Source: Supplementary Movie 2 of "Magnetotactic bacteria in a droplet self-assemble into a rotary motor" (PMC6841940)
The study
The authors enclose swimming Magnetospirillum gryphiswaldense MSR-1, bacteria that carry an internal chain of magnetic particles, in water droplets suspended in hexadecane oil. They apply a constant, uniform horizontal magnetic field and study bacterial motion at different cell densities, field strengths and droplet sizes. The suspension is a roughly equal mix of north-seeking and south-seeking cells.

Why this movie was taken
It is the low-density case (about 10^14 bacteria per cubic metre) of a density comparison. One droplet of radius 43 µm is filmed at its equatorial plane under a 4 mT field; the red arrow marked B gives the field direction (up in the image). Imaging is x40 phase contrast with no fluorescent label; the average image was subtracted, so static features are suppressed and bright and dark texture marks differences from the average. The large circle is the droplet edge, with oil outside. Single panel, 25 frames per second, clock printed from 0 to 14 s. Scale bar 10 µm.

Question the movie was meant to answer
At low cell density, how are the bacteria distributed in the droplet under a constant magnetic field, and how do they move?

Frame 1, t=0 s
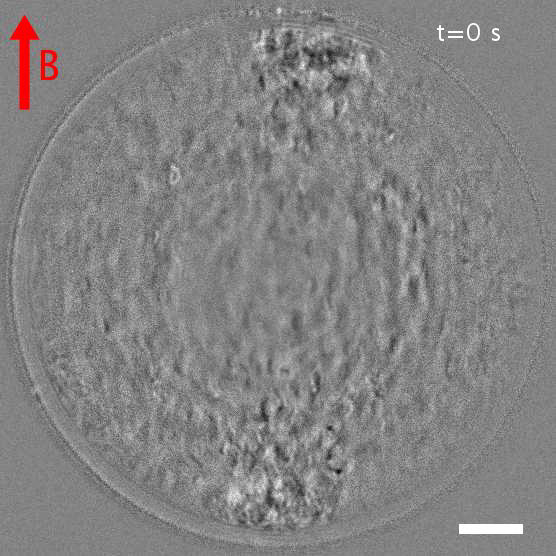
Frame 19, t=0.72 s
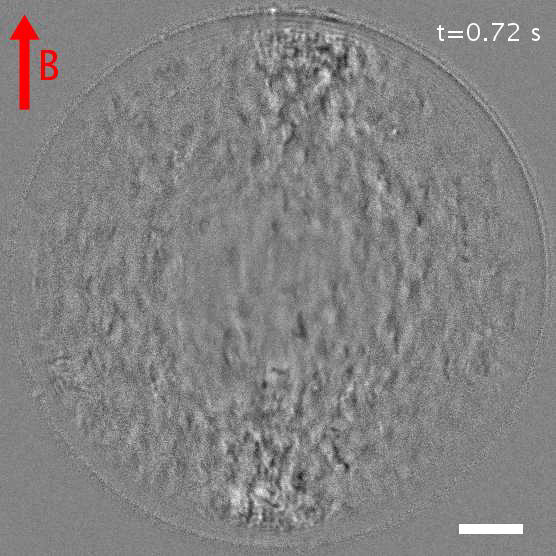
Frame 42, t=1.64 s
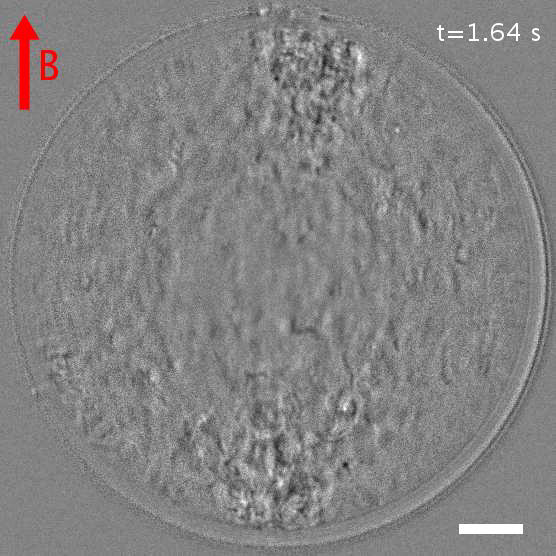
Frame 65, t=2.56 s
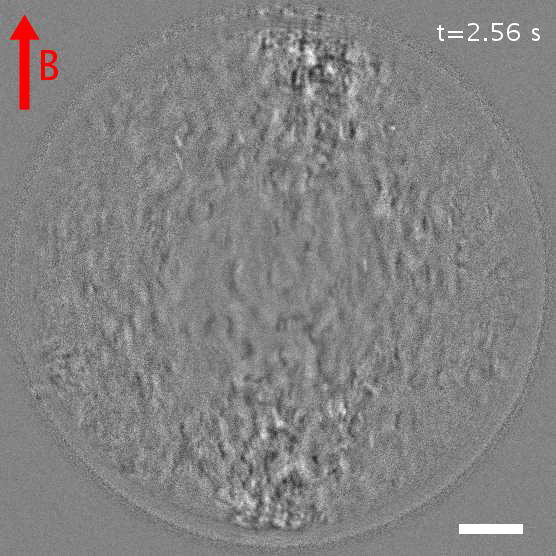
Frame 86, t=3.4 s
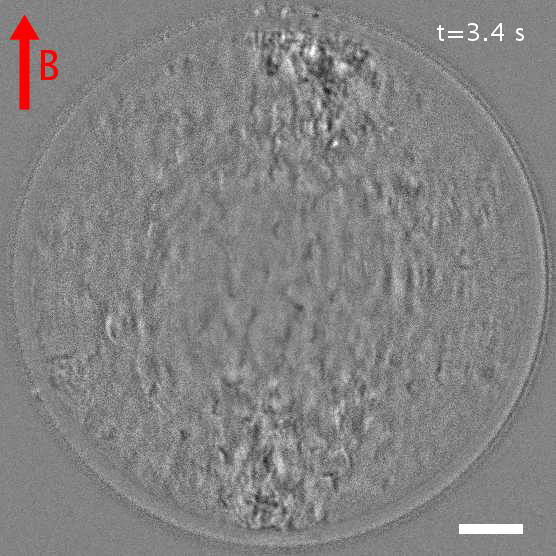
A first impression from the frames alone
The two polar populations sit off-axis on opposite flanks, with inward drift veering the same way: a possible weak forerunner of a droplet-scale vortex. Seen: the field-side gathering and its tail lie several µm to one side of the diameter parallel to B throughout, while the opposite gathering lies slightly, about 1-2 µm by eye, to the other side. The notes measured inward drift of 0.5-1 µm/s veering toward opposite flanks. Established: pushers held at a wall send fluid back behind them, and a uniform field cannot itself displace cells sideways. Inference: opposed thrusts on offset lines form a couple, so the fluid and the oil wall would receive opposite torques. Backflow could in turn carry each population sideways and reinforce the offset. Even the sparse case may therefore have a handed circulation that strengthens with density. The plain alternative is a field tilted a few degrees from the drawn arrow, which would displace the poles the same way.

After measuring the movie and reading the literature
Slow one-way turning in one sparse bacterial droplet
In the one droplet that the paper shows as its sparse case, where bacteria are said only to gather at two poles, the two crowds sit to opposite sides of the field axis and the bacteria drift slowly clockwise around the droplet, in the same layout as a dense droplet that rotates clockwise.

Magnetotactic bacteria in a droplet swim along an imposed field until the wall stops them, so north-seekers and south-seekers should gather at opposite poles. The first reader noticed that the gatherings sit to opposite sides of the field axis and suspected a weak forerunner of a vortex.

The limits come first. There is one sparse droplet, already offset when filming starts, without tracers or field reversal. The cause of the offset, fluid flow as such and any feedback are therefore untested.

The observation holds. The field-side gathering lies 5.8 µm right and the opposite one 1.1 µm left, with those signs in 13 of 13 time bins. A tilted field fails the reader's own test: the joining line leans 6° clockwise while cells lean 1 to 2° the other way, and a 6° control was read back correctly. The bacteria stream inward at about 0.6 µm/s and veer to opposite flanks. Mean clockwise drift is 0.31±0.02 µm/s, positive in 9 of 9 blocks, and 0.17±0.01 µm/s away from the gatherings (map).

Some measurements go against a simple vortex. The drift vanishes at the right edge. Rim marks at the lower left, and one streak along the right wall, move counter-clockwise. Nothing shows that wall or oil is turned.

Other movies give mixed support. In dense Movie 7, one droplet, the dark zones lie upper right and lower left during clockwise flow and take the mirror positions when field reversal makes it counter-clockwise. Movie 3 starts mirrored with counter-clockwise flow, but the flow dies while the summed offset stays, so offset alone does not set the flow. In Movie 4 texture maxima give the opposite layout under clockwise flow; texture may not follow density there.

The paper partly contains this. Fig. 2a plots the offset and veering streams of this very droplet, and Fig. 5c draws the layout for dense clockwise droplets, but the text read speaks only of polar accumulation at this density. In review the authors place the dense regions right of north and left of south only after global rotation starts; here that layout exists at far weaker flow. Figs. 1 and 4 were not opened.

Best reading, about 70%: a weak version of the known rotary state, with opposed streams forming a couple. A preferred sense at low density is not shown, since 1 of 2 non-dense droplets turned clockwise. The stated density implies about 33 cells, yet over 300 cell-like blobs are visible, so 'sparse' needs care. It is a new case of a known kind, worth counting in many sparse droplets.

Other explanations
Probabilities are separate judgements; (3) and (4) concern the origin of the offset and can hold together with the main reading. (1) Field tilted from the arrow (about 4%). For: displaces both poles the same angular way. Against: cells lean -1 to -2°, not +6°; the reader's own refutation test. (2) Optical, centring or compression artefact (about 5%). For: common 2.3 µm shift, 8-px block grid in the SD map. Against: opposite signs in 13 of 13 bins, drift in 9 of 9 blocks. (3) Chance position of the jets with no preferred sense (about 60% as the origin). For: Movie 3 offsets wander and begin mirrored. Against: steady here for 14 s, a short time. (4) Chiral bias of cells at the wall (about 20% as the origin). For: the paper reports 84% clockwise droplets and speculates about helicity. Against: Movie 3 begins counter-clockwise; no wall tracks tested. (5) Flow imposed from outside (about 10%). For: neighbours out of frame. Against: lower-left rim marks creep the other way. (6) Unequal cell traffic on the two sides and not fluid flow (about 20%). For: no tracers; side drift is small. Against: at the top the drift crosses the axis of field-aligned cells.

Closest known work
Nearest: PMC6841940 (source, opened). Same: offset layout, handed circulation, and for this very droplet a plotted PIV field (Fig. 2a). Differs: the text treats the sparse case as polar gathering only. Left as new: the measured offset, its steadiness, the cell-axis test against field tilt, and the net clockwise drift, all in one droplet. PMC7419309 (opened, passages): AMB-1 held at a wall by a perpendicular field form plumes and convection cells through hydrodynamics; differs in flat walls, concentrated suspension and, in the passages read, no handed rotation. Listed only, not opened: PMC9365388 (single magnetotactic cells in microchambers), PMC11929451 (vortex reversal before confined bacterial turbulence).

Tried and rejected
Field tilt: rejected by cell orientation with a working 6° control. Wall co-rotation or torque on the oil: not found; lower-left rim creeps counter-clockwise, right side of the rim too poorly correlated to read. Proportionality of offset and flow: came out against in Movie 3. Layout in Movie 4 by texture variance: came out opposite in 9 of 9 bins, perhaps because texture does not follow density; raw darkness was used in Movie 7 only. Fixed handedness across movies: not supported, Movie 3 begins counter-clockwise.

